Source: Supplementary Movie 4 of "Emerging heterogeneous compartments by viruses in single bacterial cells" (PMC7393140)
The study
The authors infect Escherichia coli with fluorescent reporter phage lambda and use live-cell and fixed-cell imaging to ask where viral DNA, transcripts, proteins and host replication resources are located during infection.

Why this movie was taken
It is one example cell from the live infections (strain LZ1557, dam-minus; phage λLZ1576; about 4 phages per bacterium), on an agarose pad at 30 °C. Five panels show the same cell over phase contrast: Merge; Single DNA (yellow, SeqA-mKO2, binds the methylated infecting phage DNA; the phage's lysogeny reporter, cI-mKO2, uses the same colour); DnaB (blue, host replicative helicase fused to mTurquoise2); Replicated DNA (red, TetR-mCherry, binds tetO arrays on all phage genomes, but unbound TetR also fluoresces); Capsid (green, capsid protein gpD-mNeongreen, lytic reporter). Imaged every 10 min; the printed clock runs 0 to 180 min, and many movie frames may be interpolated or repeated. The scale bar length is not stated for the movie (2 µm in the paper's figures).

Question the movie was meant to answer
Where in the cell does each signal lie, and how do its distribution and brightness change during infection?

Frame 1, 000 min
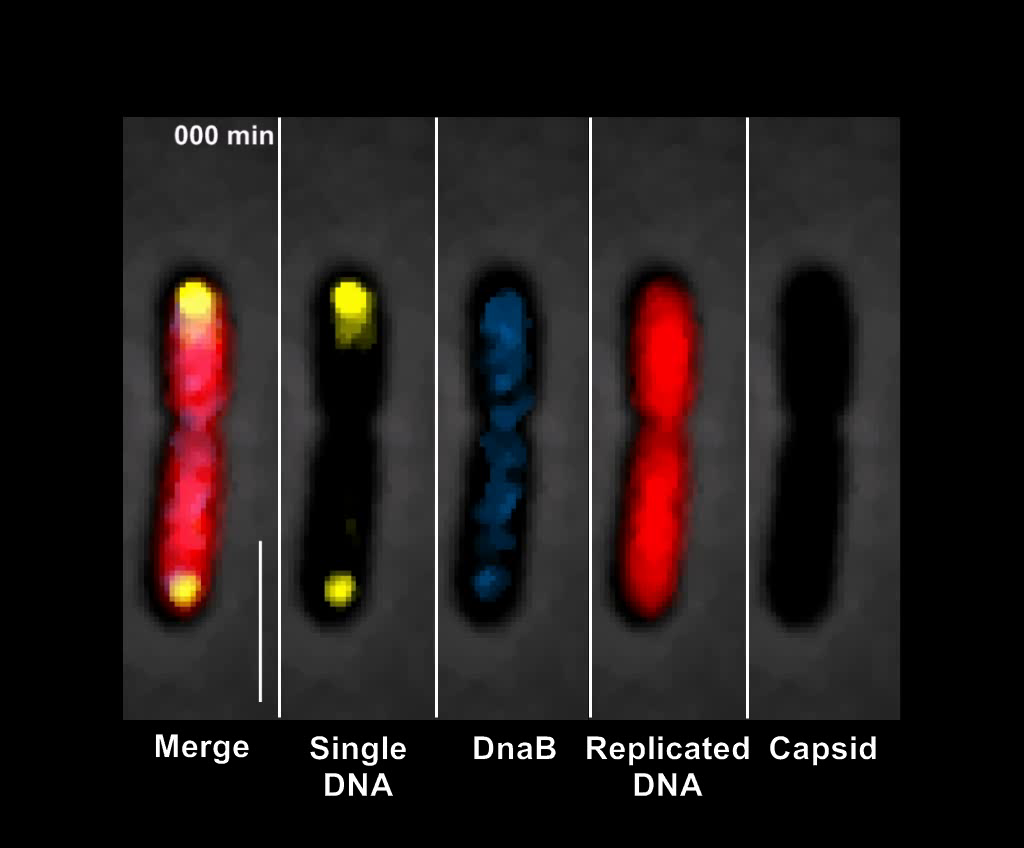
An E. coli cell has just been infected and holds injected phage λ DNA, but the frame shows no sign yet of a phage programme under way. Normally λ DNA circularises, borrows the host replication machinery, including the DnaB helicase, and then either makes capsids and lyses the cell or makes CI repressor and becomes a lysogen. Because the dam-minus host cannot methylate DNA, SeqA marks only the methylated strands that came in with the phage, while TetR can mark every copy. The experiment asks where these phage DNAs settle and whether DnaB and new copies gather around them.

SeqA is concentrated at both old poles, with a larger, brighter signal at one, trailing inward, and a compact focus at the other. The larger one may be several genomes close together, in keeping with λ's known preference for infecting at poles. DnaB is dim and patchy along the cell, as expected if it still serves the host chromosome; a patch lies near the compact SeqA focus, but recruitment cannot be inferred from it. TetR fills both halves without foci, so it is probably mostly unbound and does not show replication. Capsid signal is absent. The deep midcell constriction shows the host was already dividing, so its two halves may soon follow separate fates.

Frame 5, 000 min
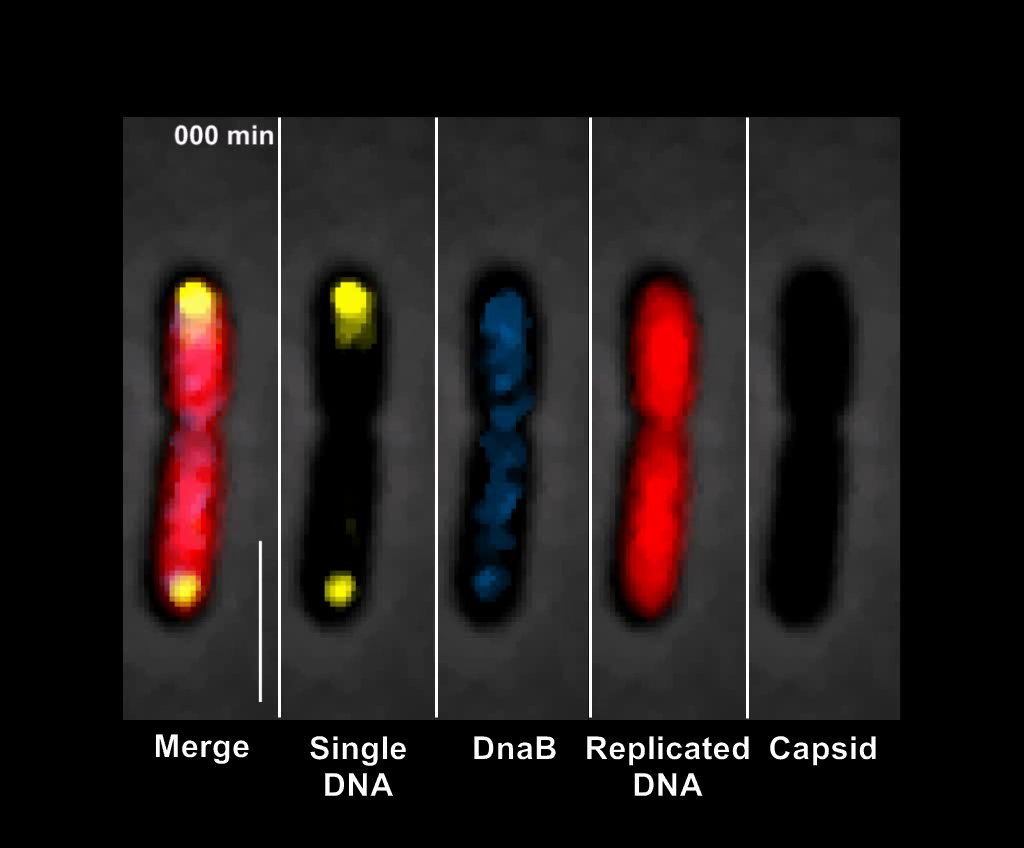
The infected cell shows no new step here, because the clock still reads 0 min and this is the same time point held on screen. SeqA at both old poles, patchy DnaB, diffuse TetR and the absence of capsid signal are all as before, so the stillness says nothing about whether the phage DNA is anchored at the poles or how fast DnaB moves. It simply fixes the baseline: methylated phage genomes in both halves of a dividing host, before any detectable replication focus or lytic protein. The next real information comes with the 10 min image, where a DnaB patch brightening beside a SeqA focus, or TetR condensing out of its diffuse pool, would be the first hint that the phage is drawing on host replication machinery.

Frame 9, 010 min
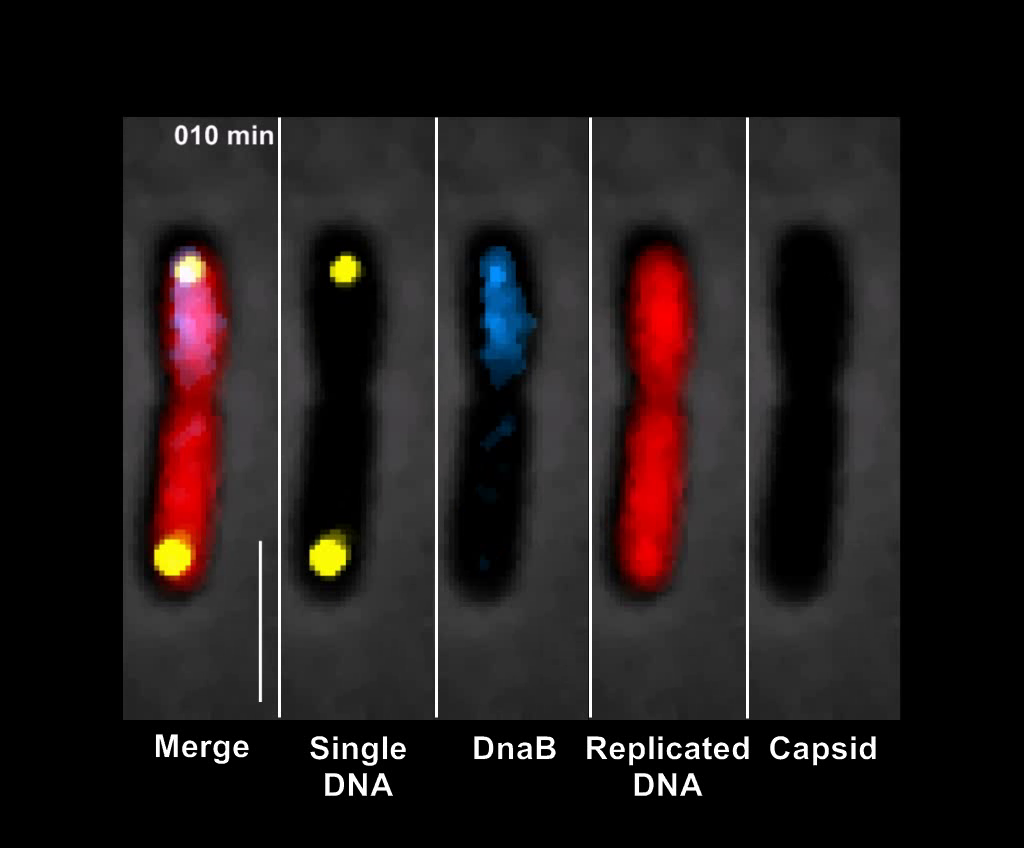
DnaB is now unevenly shared between the two halves of the dividing cell. It brightens in the half whose SeqA signal used to trail inward and nearly disappears from the other. Its brightest spots include one overlapping the polar SeqA focus, so phage DNA there may be engaging helicase for replication, though much of the DnaB lies away from the focus and could still be on the host chromosome. Part of the contrast could come from a focus difference or display threshold.

The opposite pole argues against simple recruitment: its SeqA focus has grown larger and brighter while the DnaB patch beside it has faded. SeqA has thus reversed its size order, which weakens my earlier reading of the larger signal as several genomes; the lost trail may have been DNA moving during imaging. Both foci remain polar, suggesting restricted DNA movement. TetR is still mostly diffuse and capsid absent, so neither clear amplification nor lytic expression is visible. The constriction persists without separation.

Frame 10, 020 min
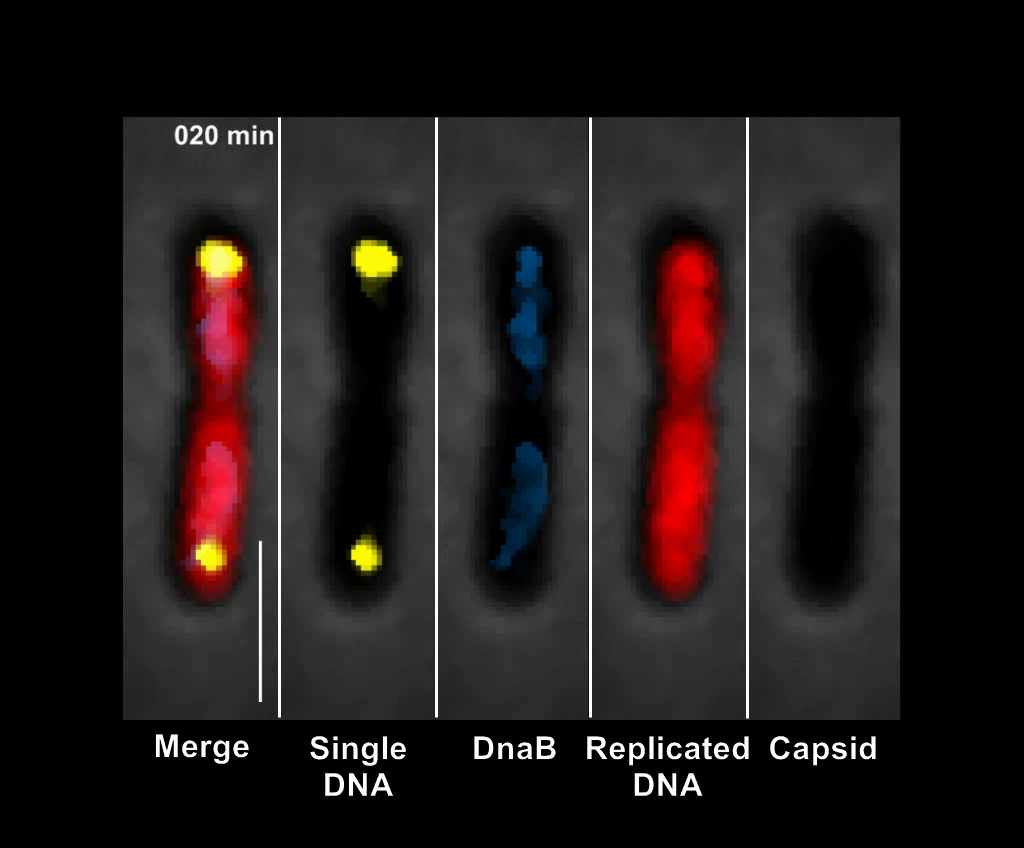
DnaB is back in both halves of the dividing host, so its 10 min imbalance was short-lived and is weak evidence for helicase recruitment by the phage. The brighter half has dimmed, and the nearly empty half now holds a faint, elongated band. In each half most DnaB lies along the cell interior, probably on or near the host nucleoid. One lobe still overlaps a polar SeqA focus, and at the opposite pole the band's tip reaches beside the other focus, so some phage access to helicase remains possible.

The SeqA foci have swapped size order again, and the larger one has a faint inward tail. Since this host cannot make new methylated strands, the swapping probably reflects DNA moving in depth or changing SeqA occupancy rather than a growing number of marked strands. Both foci have now stayed near their poles for 20 min, supporting confinement. TetR is slightly uneven but has no distinct focus, and capsid is absent, so replication and lytic expression remain undetected. The halves are still joined.

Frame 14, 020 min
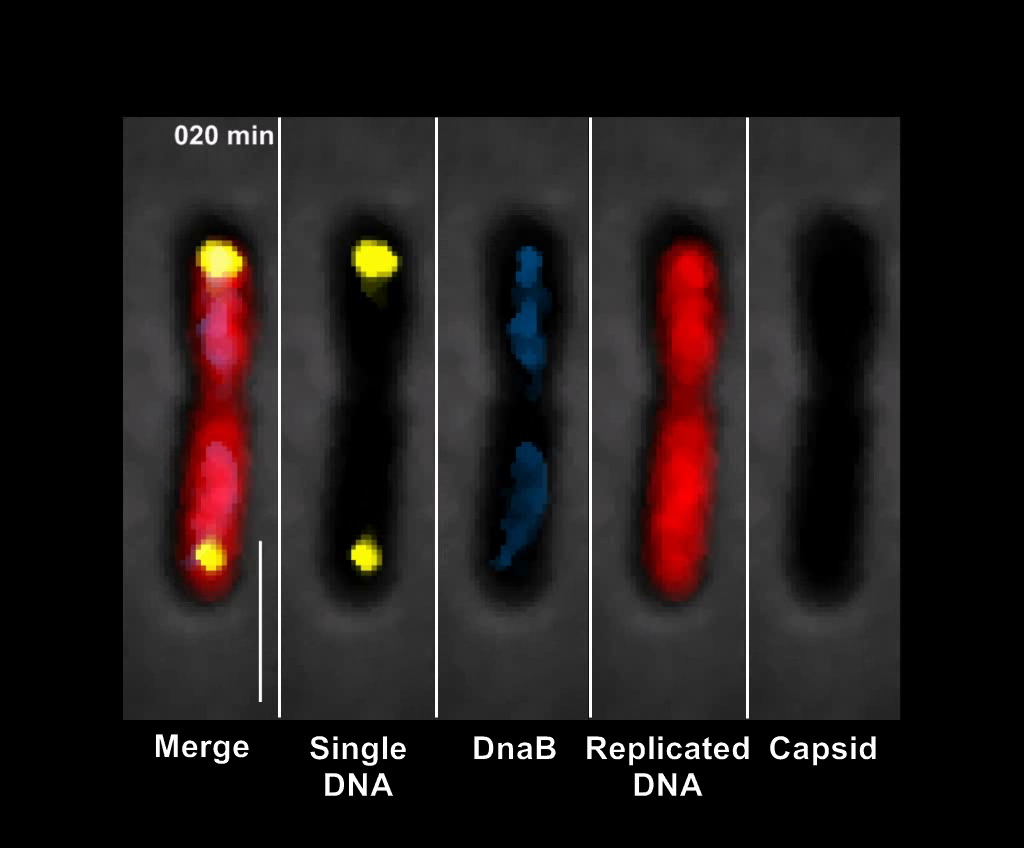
The infected cell shows nothing new, because this is the same 20 min time point held on screen. The unchanged SeqA foci, DnaB bands and diffuse TetR therefore add no evidence that phage DNA is anchored or that helicase has settled on the nucleoids.

The mKO2 signal is still confined to compact polar foci, with one short tail. This fits SeqA on the infecting DNA better than cI-mKO2, which would probably spread through the cytoplasm if the lysogeny reporter were strongly on. With capsid also absent, neither half shows a detectable commitment to lysis or lysogeny. The 30 min image will test whether DnaB stays along the cell interior or gathers where TetR begins to condense.

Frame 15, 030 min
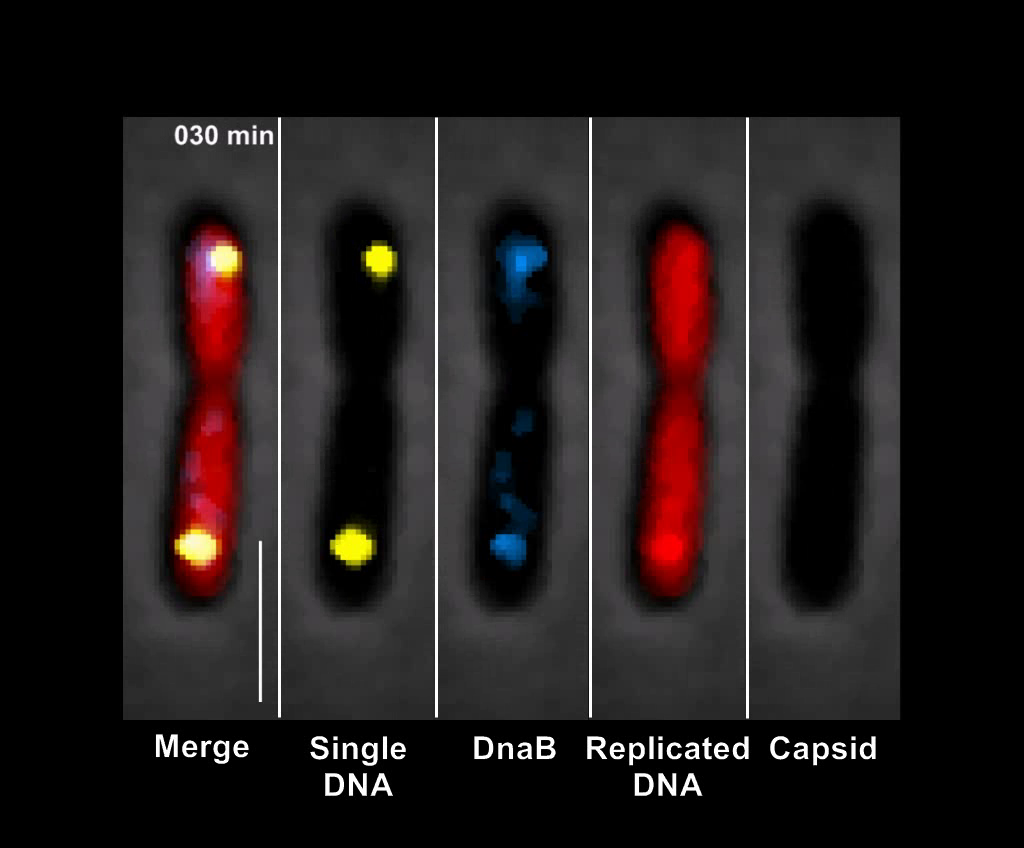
Helicase and phage DNA now come together at both poles, the strongest sign so far that λ is drawing on host replication machinery. DnaB has left most of the cell interior. In one half it is bright around the polar SeqA focus, with its peak just to one side. In the other it forms a compact spot on the SeqA focus, leaving only faint patches inward. In λ generally, the phage O and P proteins load DnaB at the phage origin, so this is probably recruitment, though one time point cannot rule out another passing fluctuation.

At that second pole TetR has condensed into its first distinct focus, coinciding with SeqA and DnaB. This suggests local tetO copies are accumulating, although clustered infecting genomes could contribute. Spillover from mKO2 is less likely, since the equally large SeqA focus at 20 min at the opposite pole gave no such TetR spot. That opposite pole still lacks a TetR focus, so the two halves may be progressing unequally. Capsid remains absent and the halves stay joined.

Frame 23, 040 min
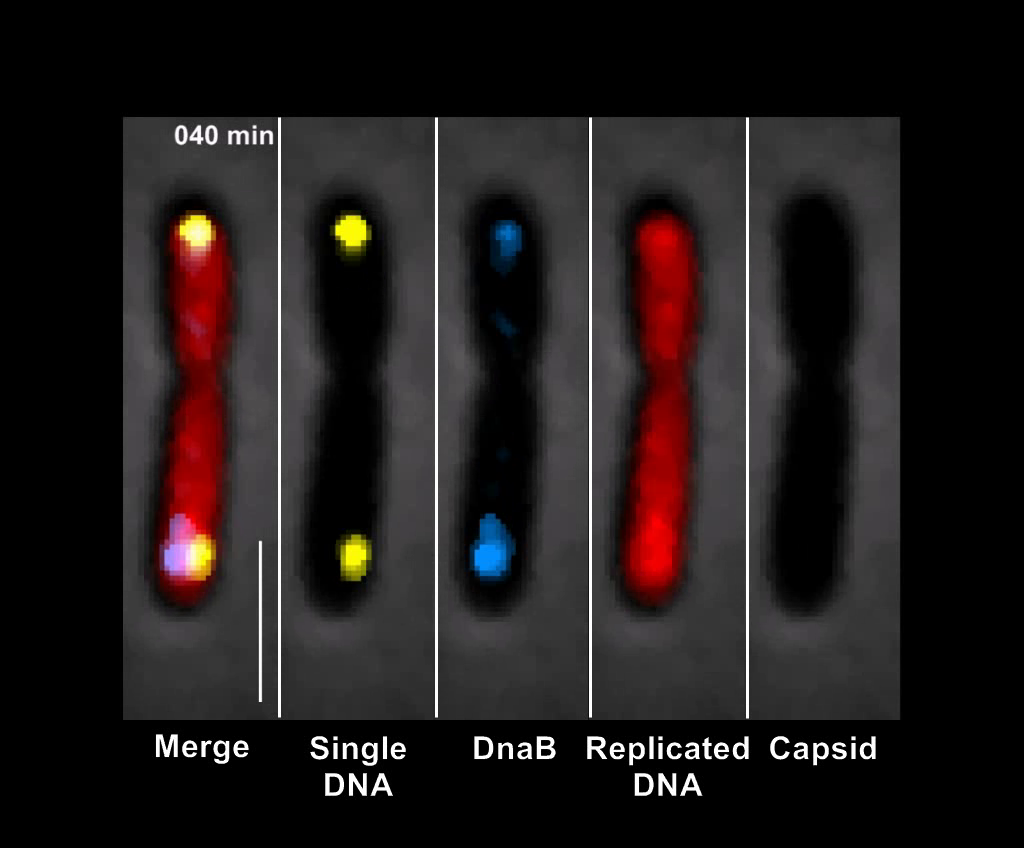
Replication of λ DNA now appears to be under way at one pole, where helicase is gathering strongly. DnaB there has become much brighter and has spread into a compact mass with an inward lobe, while the interior of that half has almost emptied. This makes the passing fluctuation I allowed for at 30 min less likely. The TetR focus at the same pole has broadened into a bright zone, as expected if unmarked phage copies are accumulating around the template.

DnaB now peaks beside the SeqA focus, overlapping only its edge. Since new strands carry no methylation, helicase is probably working largely on copies that SeqA cannot mark. The smaller SeqA focus need not mean lost DNA, given its earlier fluctuations.

The opposite pole lags: its DnaB has shrunk to a dim spot on SeqA, with only a faint TetR rise there. The two poles may be competing for limited helicase, though the halves need not still share cytoplasm. Capsid remains undetected.

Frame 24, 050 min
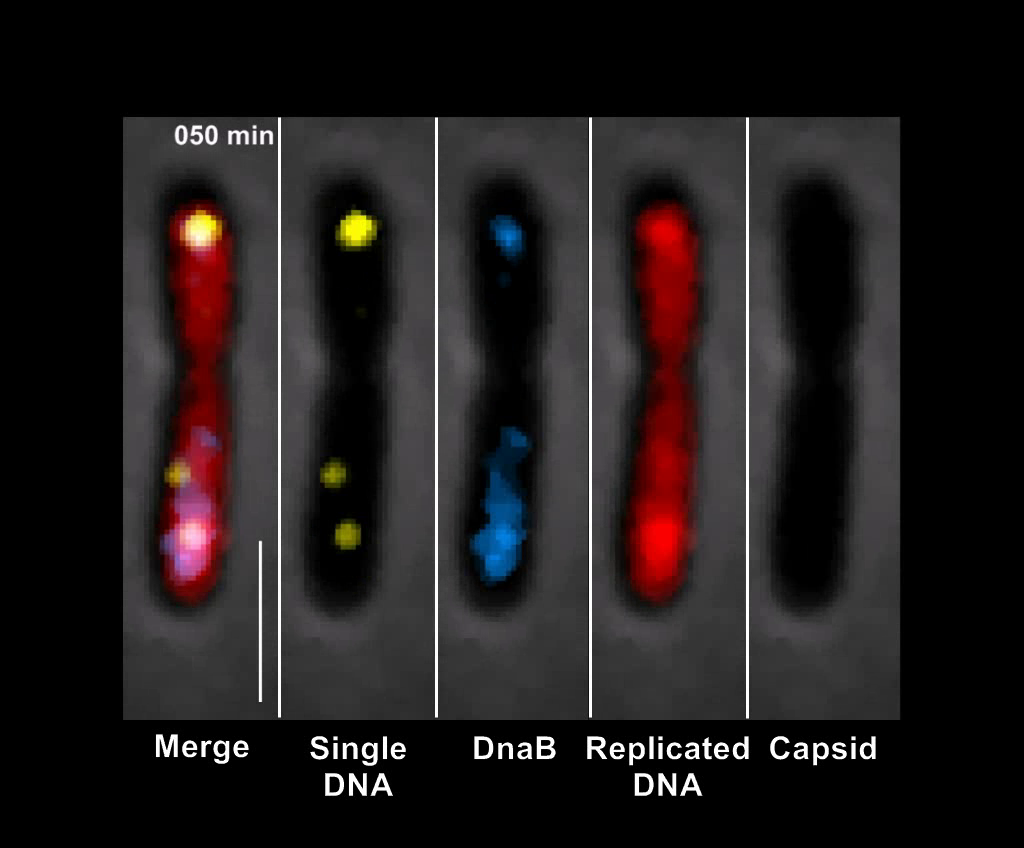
Phage replication is expanding in the leading half. TetR has gathered into a brighter focus near the pole, which fits continued accumulation of tetO copies. DnaB now extends from that pole well toward midcell, dimmer at its peak but over a much larger area. Helicase has probably spread over a growing pool of λ DNA, although TetR is much weaker along the inner stretch, so some DnaB there may be on host DNA.

The single SeqA focus in this half has become two dimmer ones. One sits in the DnaB–TetR zone and the other lies further inward at the cell edge, with no matching TetR focus. Semiconservative copying could do this by parting the two methylated parental strands, but two clustered infecting genomes could also have separated. Either way, my earlier polar confinement was not permanent.

The opposite pole still lags, but its TetR focus is now clearer, coinciding with SeqA and a small DnaB spot, so replication may be starting there too. Capsid remains undetected.

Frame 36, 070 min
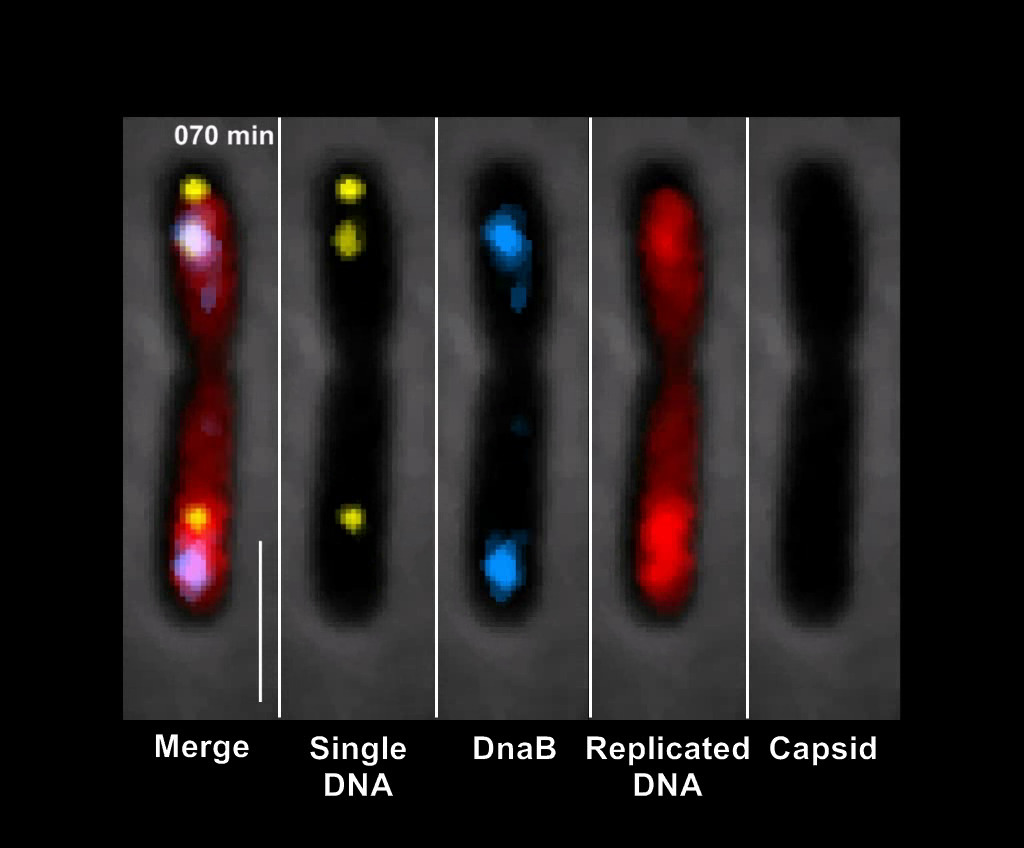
Both halves of the dividing host now concentrate helicase into compact zones, so phage replication is probably becoming established in the lagging half too. There, the large SeqA focus first gave way to a faint polar signal trailing to an inward focus, then to two foci near the pole. Only the inner one coincides with bright DnaB and a modest TetR rise; the one at the tip has neither, so methylated phage DNA in the same half is not equally engaged. Separation of clustered genomes or of parental strands could explain the pair.

In the leading half, DnaB withdrew from the interior and condensed near the pole, suggesting that its 50 min spread was transient rather than lasting expansion. TetR has lengthened into a lobed zone: SeqA sits in its inner part and DnaB peaks in its outer part, consistent with helicase working mainly on unmarked copies. The two SeqA foci became one, leaving strand parting there unproven.

With DnaB bright at both ends, my competition idea weakens. Capsid remains undetected.

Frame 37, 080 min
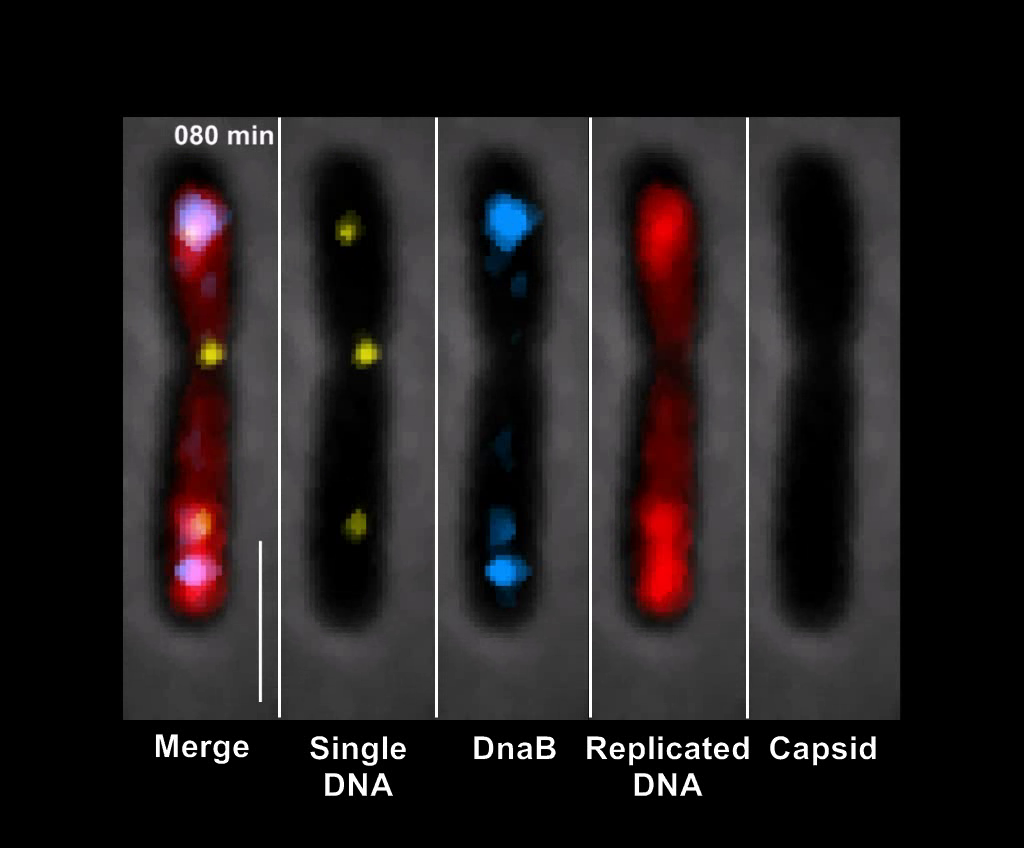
Phage replication in the lagging half is catching up. DnaB there has grown into a larger, brighter mass closer to the pole, and TetR has gone from a modest rise to a strong zone around it, as expected if unmarked λ copies are accumulating. The remaining SeqA focus is dimmer and lies at the inner edge of the DnaB mass, as in the leading half, where helicase also peaks away from marked DNA.

In the leading half, TetR now forms two joined lobes. DnaB is bright in the outer one and weaker beside SeqA in the inner one, so replication may have more than one centre within a shared region.

The SeqA focus at the lagging tip is gone, and a bright one sits at the division constriction without clear DnaB or TetR enrichment. It may be the same unengaged phage DNA relocated, but 10 min sampling cannot establish identity, and unbound SeqA clustering is possible. Capsid remains undetected.

